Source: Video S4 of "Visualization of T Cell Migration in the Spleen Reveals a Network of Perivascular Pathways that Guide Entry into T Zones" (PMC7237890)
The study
The authors use intravital two-photon microscopy of the surgically exposed spleen in anaesthetised mice to follow how circulating T cells move between splenic compartments.

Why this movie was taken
To follow individual T cells in and around a T zone under normal conditions. Recipients are hCD2-DsRed mice (endogenous T cells, red) given GFP+ T cells (green) 24 h before imaging; overlap looks yellow. There are two examples, each from an 87 µm z-stack (planes 3 µm apart, generally every 15-30 s). White lines in the overview outline the labelled T zone and connected bands of T cells ("tracks"). Later processed views show a red surface made from the time projection of endogenous T cells, a hand-drawn pink surface for the track lumen, transferred cells as green surfaces, and time-coloured paths of selected cells. Example 2 includes XY and XZ (side) views. The printed clock is min:sec and probably restarts between sequences. Scale bar 50 µm at the start, 10 µm in the last view.

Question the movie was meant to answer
How do transferred T cells move in the tracks and T zone, and do their paths have any preferred direction?

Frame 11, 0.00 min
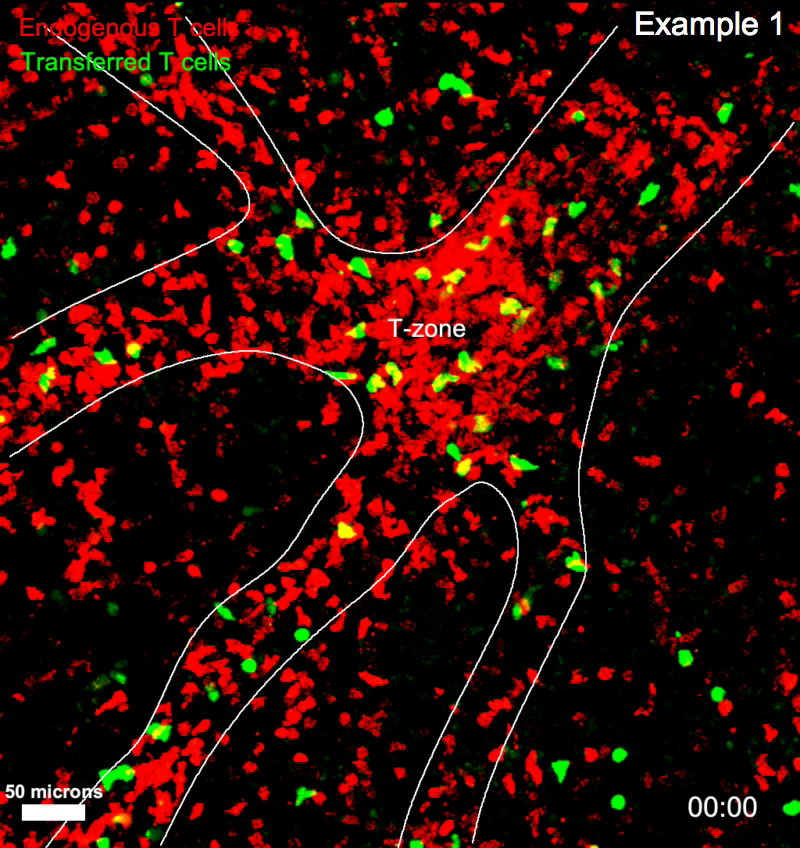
The spleen keeps its T cells in a T zone within the white pulp, surrounded by blood-filtering red pulp. Blood vessels release lymphocytes mostly into the marginal zone and red pulp, so T cells must crawl to reach the T zone. Other work shows that CCR7 and its ligands CCL19 and CCL21, displayed by fibroblastic stromal cells, draw them in and support their migration there. The experiment asks whether the bands of T cells joining the T zone serve as routes, and whether traffic along them has a preferred direction.

Here endogenous DsRed+ T cells pack most densely in the T zone and continue outward in several looser arms, while the tissue between holds scattered T cells; its identity is unlabelled, but it is probably largely red pulp. Twenty-four hours after transfer, GFP+ T cells already occupy the T zone, the tracks and the surrounding tissue, so they have joined the resident population. Many in the T zone and tracks are elongated or irregular, as crawling T cells are, whereas several outside are round, perhaps less motile. Overlap of the two labels probably reflects cells stacked in depth rather than double expression. One time point cannot yet show movement or direction.

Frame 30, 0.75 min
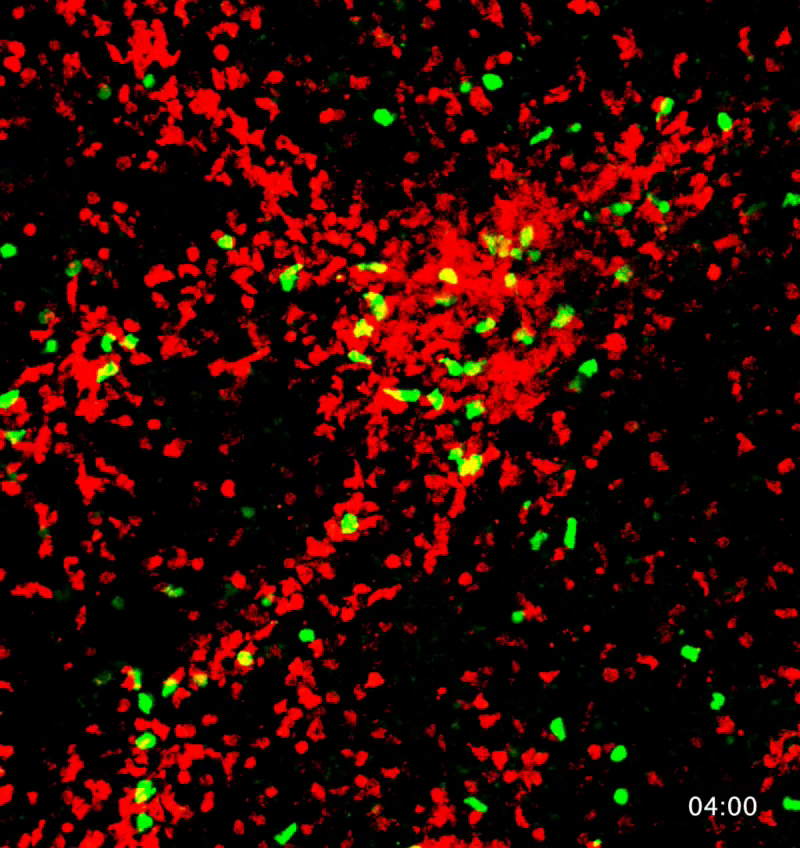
Transferred T cells are crawling at different speeds in different places, while the T zone and tracks keep their overall layout as individual cells move within them. In the T zone, GFP+ cells stretch, round up and change position over four minutes on the printed clock, as expected of amoeboid crawling through a stromal network, and their paths point in mixed directions. One elongated cell, apparently the same one throughout, moves about four cell diameters inward from the T-zone margin, probably 9-14 µm/min because the scale is uncertain. Elsewhere, lymphocytes average about 10 µm/min in lymph nodes and 5 µm/min in splenic white pulp (PMC13721799).

The tracks already hint at a direction. A loose group of GFP+ cells at the outer end of the long arm climbs together toward the T zone by about two diameters, and a flank-band cell advances about three. Yet a cell in the long arm's neck barely shifts, and one in another arm crawls outward by about five, so neither movement nor direction is uniform. Several round cells outside stay put, supporting the earlier guess of lower motility, perhaps through adhesion or weaker guidance cues. Overlap comes and goes within single moving cells, favouring stacking in depth.

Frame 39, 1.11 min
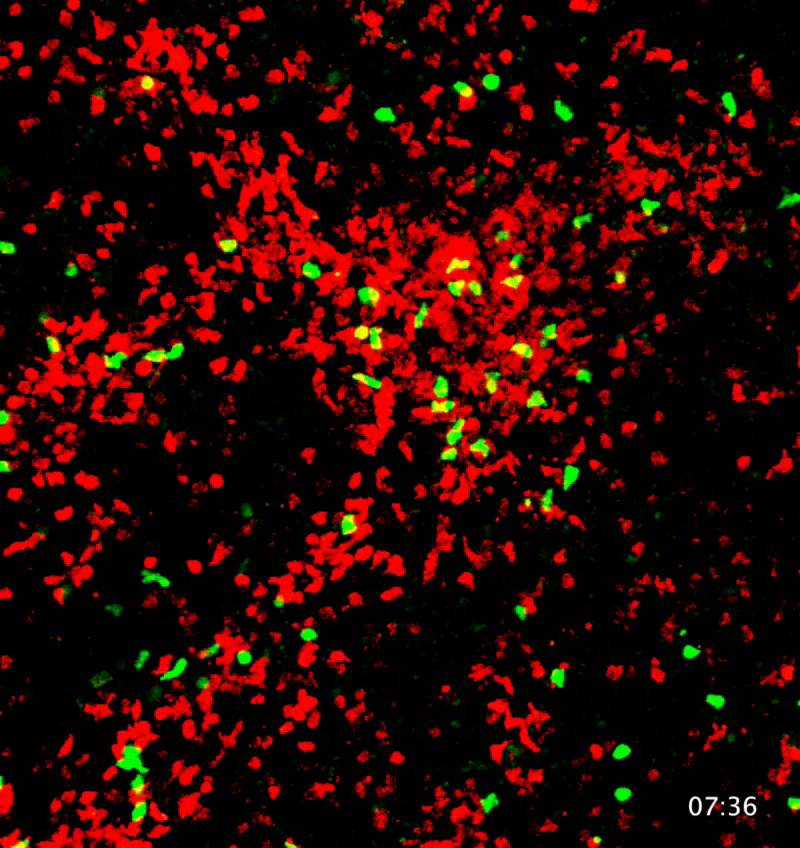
Transferred T cells keep crawling through the T zone, changing shape and swapping neighbours within tens of seconds, but their paths there still share no obvious direction. Outside it, inward progress spreads to more cells. Three GFP+ cells beyond the T zone, in and beside the narrow track, each advance about two to four cell diameters toward it over 3.6 minutes on the printed clock. From the T-cell cluster at one flank, at least one cell also extends out toward the T zone. In the long track, the leader of the outer group climbs almost three diameters further, while cells behind it mostly jostle. Chemokine guidance could explain this, but so few paths could equally be chance.

So location outside does not itself mean immobility, which qualifies the earlier contrast. Several round cells there remain anchored, as does the cell in the long track's neck. Part of the dense endogenous T-cell area looks thinner, but focus drift could cause that as readily as cells leaving.

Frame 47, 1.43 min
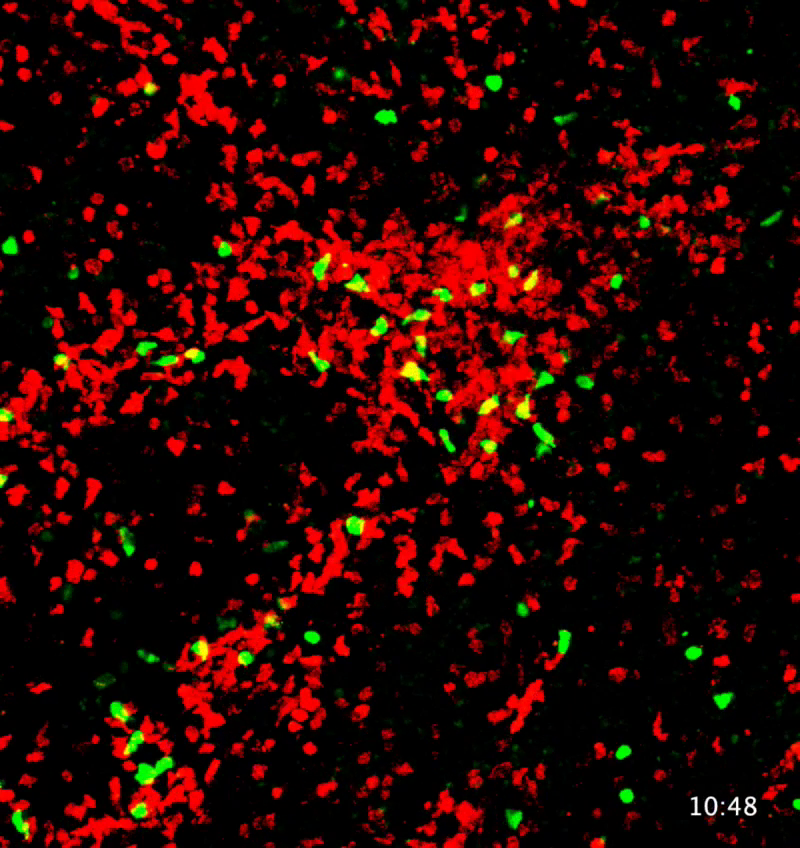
Most transferred T cells in the T zone keep crawling and reshaping over these 3.2 minutes on the printed clock, repeatedly meeting and separating. Paths inside it remain mixed: one elongated GFP+ cell near the margin slips outward early, then stays at the edge, extending and contracting. This fits local searching along a stromal network better than shared flow.

At the periphery, inward movement gains further support. One cell just outside advances steadily into the T-zone border by about three diameters, another farther out moves about two diameters toward it, and the flank cluster, which lies in a band of endogenous T cells, shifts inward by roughly one or two. In the long track, the leading cell of the outer group draws up to a stationary cell farther in, those behind it spread apart with back-and-forth displacement, and the neck cell remains anchored. Other outside cells stay put, so any guidance, perhaps through CCR7 ligands, does not affect all equally.

Endogenous cells regroup in one arm as the T zone stays dense, so the earlier thinning is not evidence of emptying.

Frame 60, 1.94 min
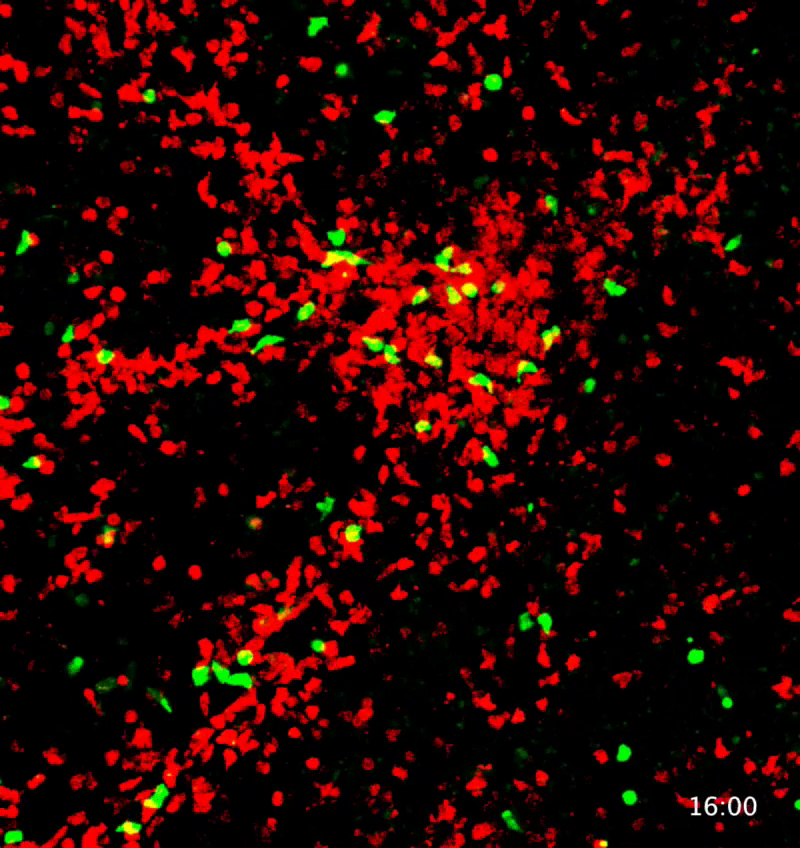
Transferred T cells are now making sustained progress along two tracks, both toward the T zone, which is the strongest evidence so far for directed traffic. In the flank band, two elongated GFP+ cells crawl one behind the other at a fairly steady pace, advancing about three to four cell diameters in 5.2 minutes on the printed clock to reach the T-zone approach. In the long track, a few cells leave the outer group and climb toward stationary cells farther in.

Not every cell goes inward. The cell trailing that flank pair turns back and moves about two to three diameters outward, two at the outer end of the long track slip outward by about one, and another leaves the same group sideways into T-cell-poor tissue, covering about four. The band therefore neither confines cells nor sets one direction.

The neck cell and several round cells outside remain anchored. Inside the T zone, paths stay mixed as cells meet and part, consistent with local search after arrival. Stromal fibres within the tracks probably guide the crawling, with CCR7 ligands perhaps biasing its direction, but neither is labelled.

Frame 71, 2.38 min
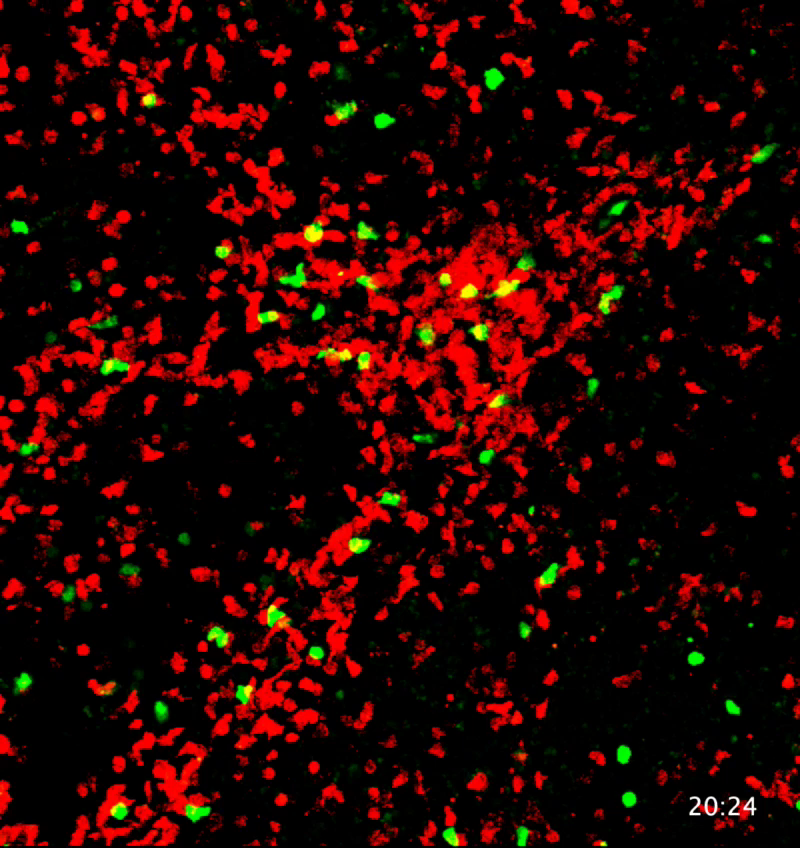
Traffic toward the T zone persists but is stop-and-go, with cells on the same route moving independently. In the flank band, the leading GFP+ cell crawls about four diameters farther, to the T-zone margin. Its follower advances about two diameters, slowly, which weakens the earlier impression of a steady file. In the long track, two cells climb inward, one by about four diameters and the other by nearly three, while others hold position and one at the outer end first edges inward, then slips sideways. The cell that left that track sideways goes about three diameters farther into the surrounding tissue, crawling as it would within the band.

Just outside the T zone, one cell pauses for about two minutes, then moves steadily inside; a more distant one stretches and advances about three diameters inward, leaving its neighbour behind. At two margins, a few cells move outward from the edge, so the border is not a one-way gate.

Nearby cells behaving so differently suggests that each alternates between adhesion and crawling, perhaps on stromal fibres, with local cues biasing its direction. Long-anchored round cells still have not moved.

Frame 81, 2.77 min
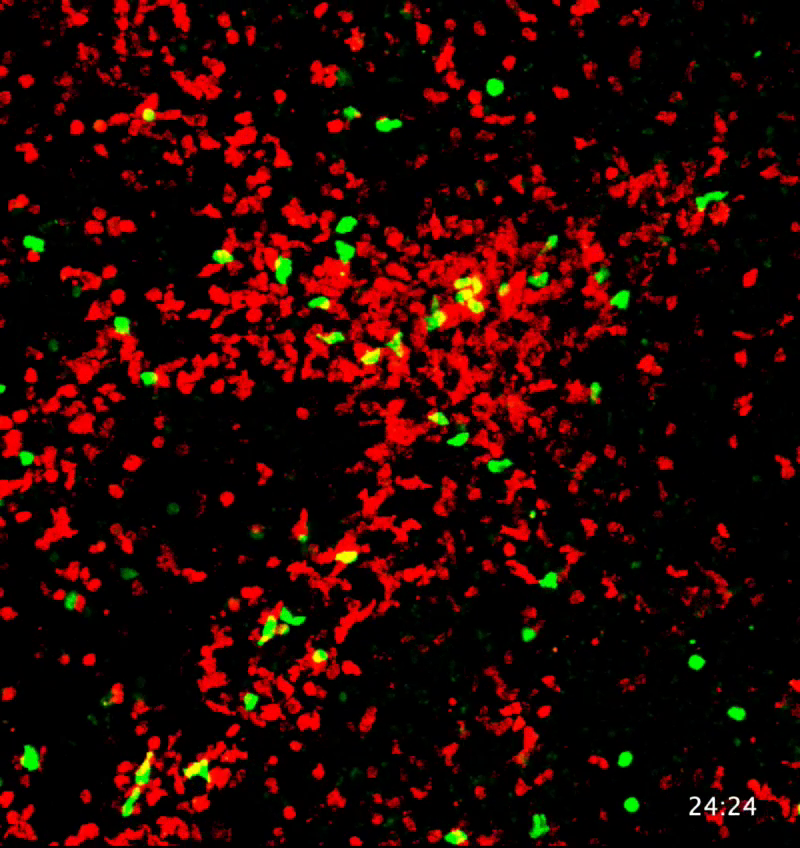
Traffic toward the T zone continues, and several arms now contribute to it. At the outer end of one arm, an elongated GFP+ cell crawls steadily inward by roughly four cell diameters in four minutes on the printed clock. On the opposite side, one cell keeps a similar pace into the T zone, passing a neighbour that hardly moves, while a cell farther out in that arm advances early and then stalls.

In the long track, a cell beyond the neck moves inward and then disappears, probably into another depth. One cell in the outer group climbs about two to three diameters, and another closes on a stationary neighbour. The neck cell remains largely anchored. The cell that had left this track sideways turns and crawls parallel to it, away from the T zone.

Within the T zone, several cells converge into a tight central cluster. They might be meeting at the same stromal or dendritic cell, or only overlapping in depth. At the zone's margin, two cells pass in opposite directions, so inward bias in the tracks gives way to mixed local searching. Round cells outside still hold position.

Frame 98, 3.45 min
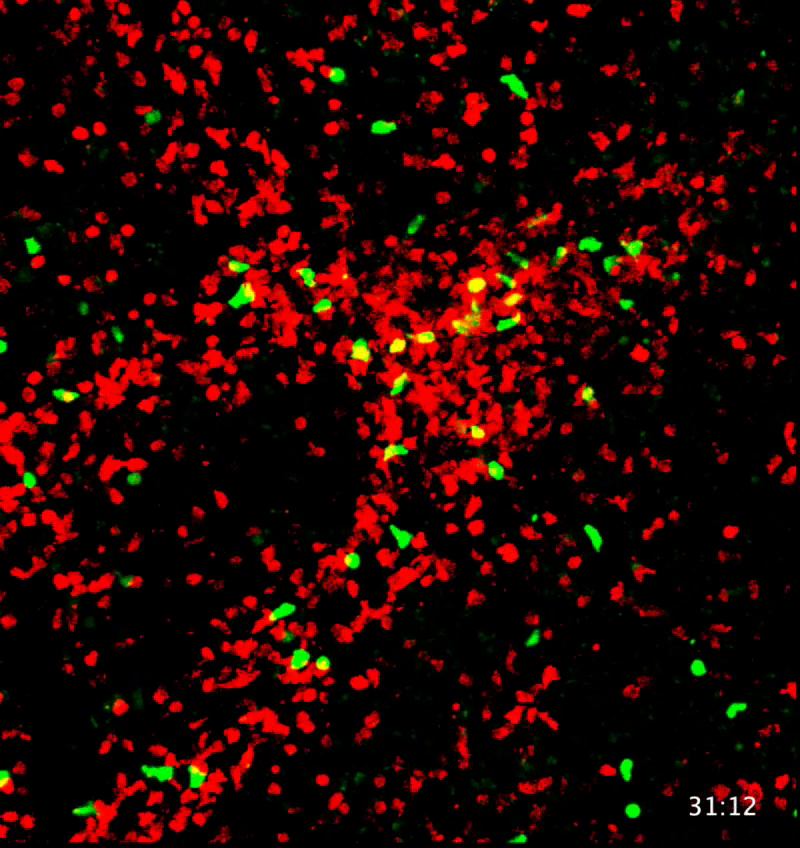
Traffic along the tracks is two-way, though inward runs still outnumber outward ones. In the long track, a GFP+ cell comes up beside the anchored neck cell and, over about four minutes on the printed clock, crawls past it toward the T zone. A follower climbs about four diameters over the whole 6.8 minutes and stops beside another stationary cell, while the outer group makes little inward progress. The arm opposite the flank keeps delivering elongated cells to the T-zone approach.

In the flank band, however, one cell crawls steadily outward by about five diameters. It is the same cell that had advanced inward and stalled just before, so one cell can use a track in both directions. The cell that had left the long track sideways crawls back to its outer end, completing a wide loop. Two neighbours at the T-zone margin part: one heads toward the flank band, the other skims steadily along the border without entering.

The central cluster loosens as one cell stays and others spread out, so it was a brief encounter or overlap in depth rather than lasting adhesion. A shared stromal scaffold probably permits travel both ways, with inward bias only partial. Some round cells outside remain anchored, but others now stretch, so arrest there can be temporary.

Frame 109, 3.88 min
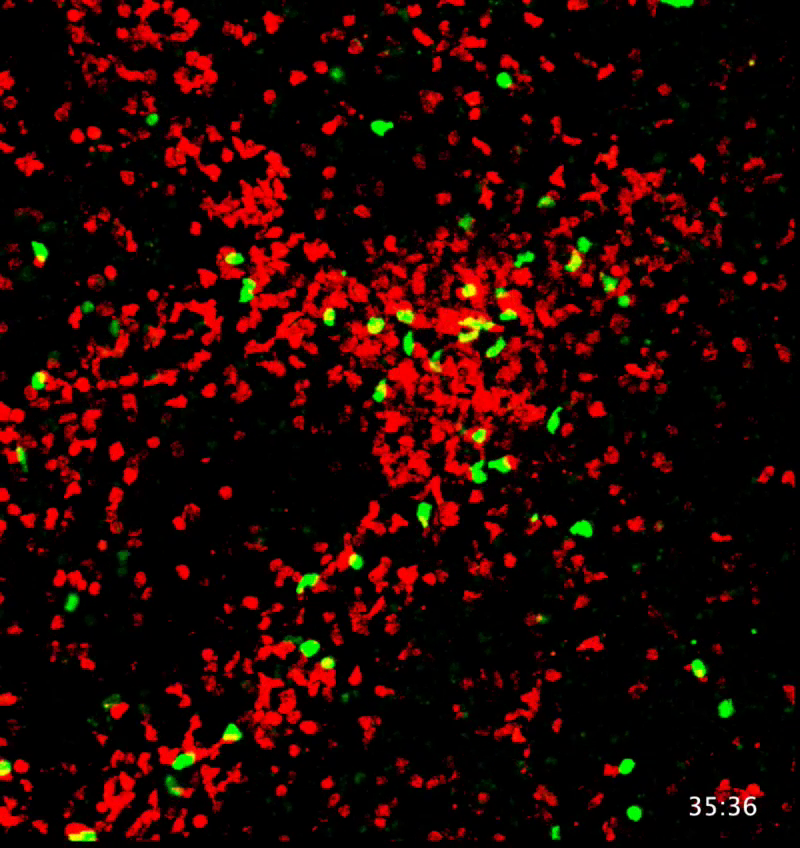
Over these 4.4 minutes on the printed clock, transferred T cells move inward at several points, mostly in bursts. In the long track, one GFP+ cell leaves the outer group late and climbs about three to four diameters, and another farther in advances about two to three. Near the T-zone entrance, a cell lingers for roughly three minutes, then crawls inward. Beside it the neck cell stays anchored, as does one lower down. A cell just outside the opposite T-zone border pauses, then stretches and crawls toward the border. No clear outward run appears in the long track, so inward bias there is firmer, though the sample is small; in the flank band, the outward-moving cell goes about one or two diameters farther, then slows.

Inside the T zone, paths stay mixed. Two cells pass in opposite directions, and one skims the outer border without entering. Another, which came in from the T-cell-poor gap between two tracks, crosses about five diameters before slowing beside a nearly stationary neighbour, so tracks may not be the only way in, although depth could hide a connection. Cells sharing a region probably share the same chemokines, so such differences suggest each cell's adhesion and polarity also set its path. Most round cells outside remain arrested.

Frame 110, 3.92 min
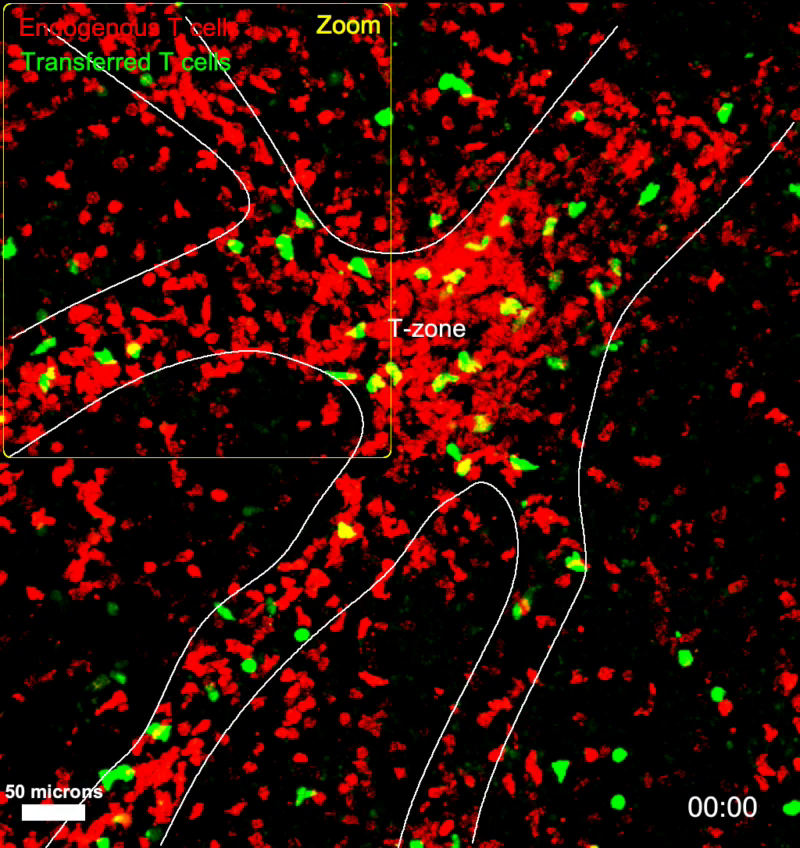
The T cells have not jumped: the clock returns from 35:36 to 00:00, so this view goes back to the start rather than adding new migration. Comparing the two ends shows what lasted. The T zone and its arms keep their general layout over about 36 minutes although many transferred cells have changed position within them, so the tracks outlast any one cell's passage.

Four round GFP+ cells outside the outlines keep almost the same arrangement, sharing only a shift of about one cell diameter that fits tissue drift. Their arrest therefore lasts at least half an hour, perhaps through adhesion to local stroma or macrophages, or through poor motility; neither is labelled.

The outlined arms differ in occupancy: the long track holds many GFP+ cells, the narrow neighbouring one few. The region now boxed includes two bands converging on the T zone, with several transferred cells near their junction, a useful place to test direction. The T zone's looser endogenous population at the end could reflect depth drift or bleaching, not only cell loss.

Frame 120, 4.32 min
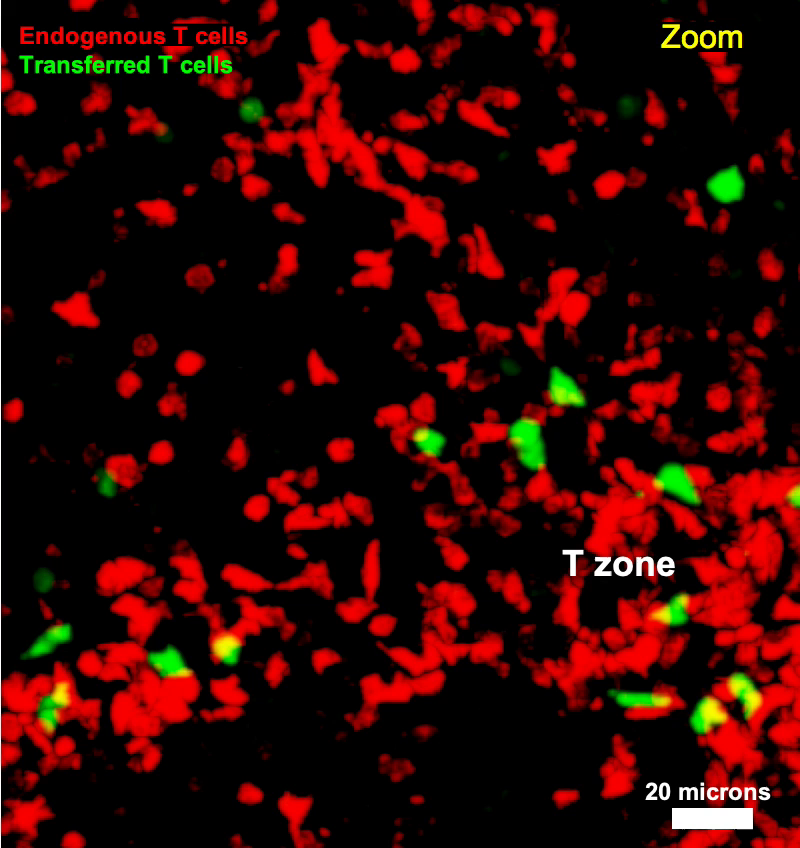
The T cells have not moved: this closer view of the boxed region shows the same moment, with each GFP+ cell still in the same arrangement, so it adds detail about cell state but no evidence of direction.

Two bands of endogenous T cells converge on the T zone. In one, DsRed+ cells form a chain of elongated bodies lying along the band, whereas many in the gap between the bands are rounder and more separate. That alignment suggests cells crawling along a shared scaffold, probably stromal fibres, although shape cannot say which way they travel. Transferred cells are unevenly spread: four sit in the outer flank band and several near the junction, but the outer part of the chain-like band has no bright ones.

Near the T zone, some GFP+ cells are wedge-shaped or stretched to about 14 µm, as polarised, crawling T cells are. Overlap covers only part of many cells, again favouring stacking in depth over double expression.

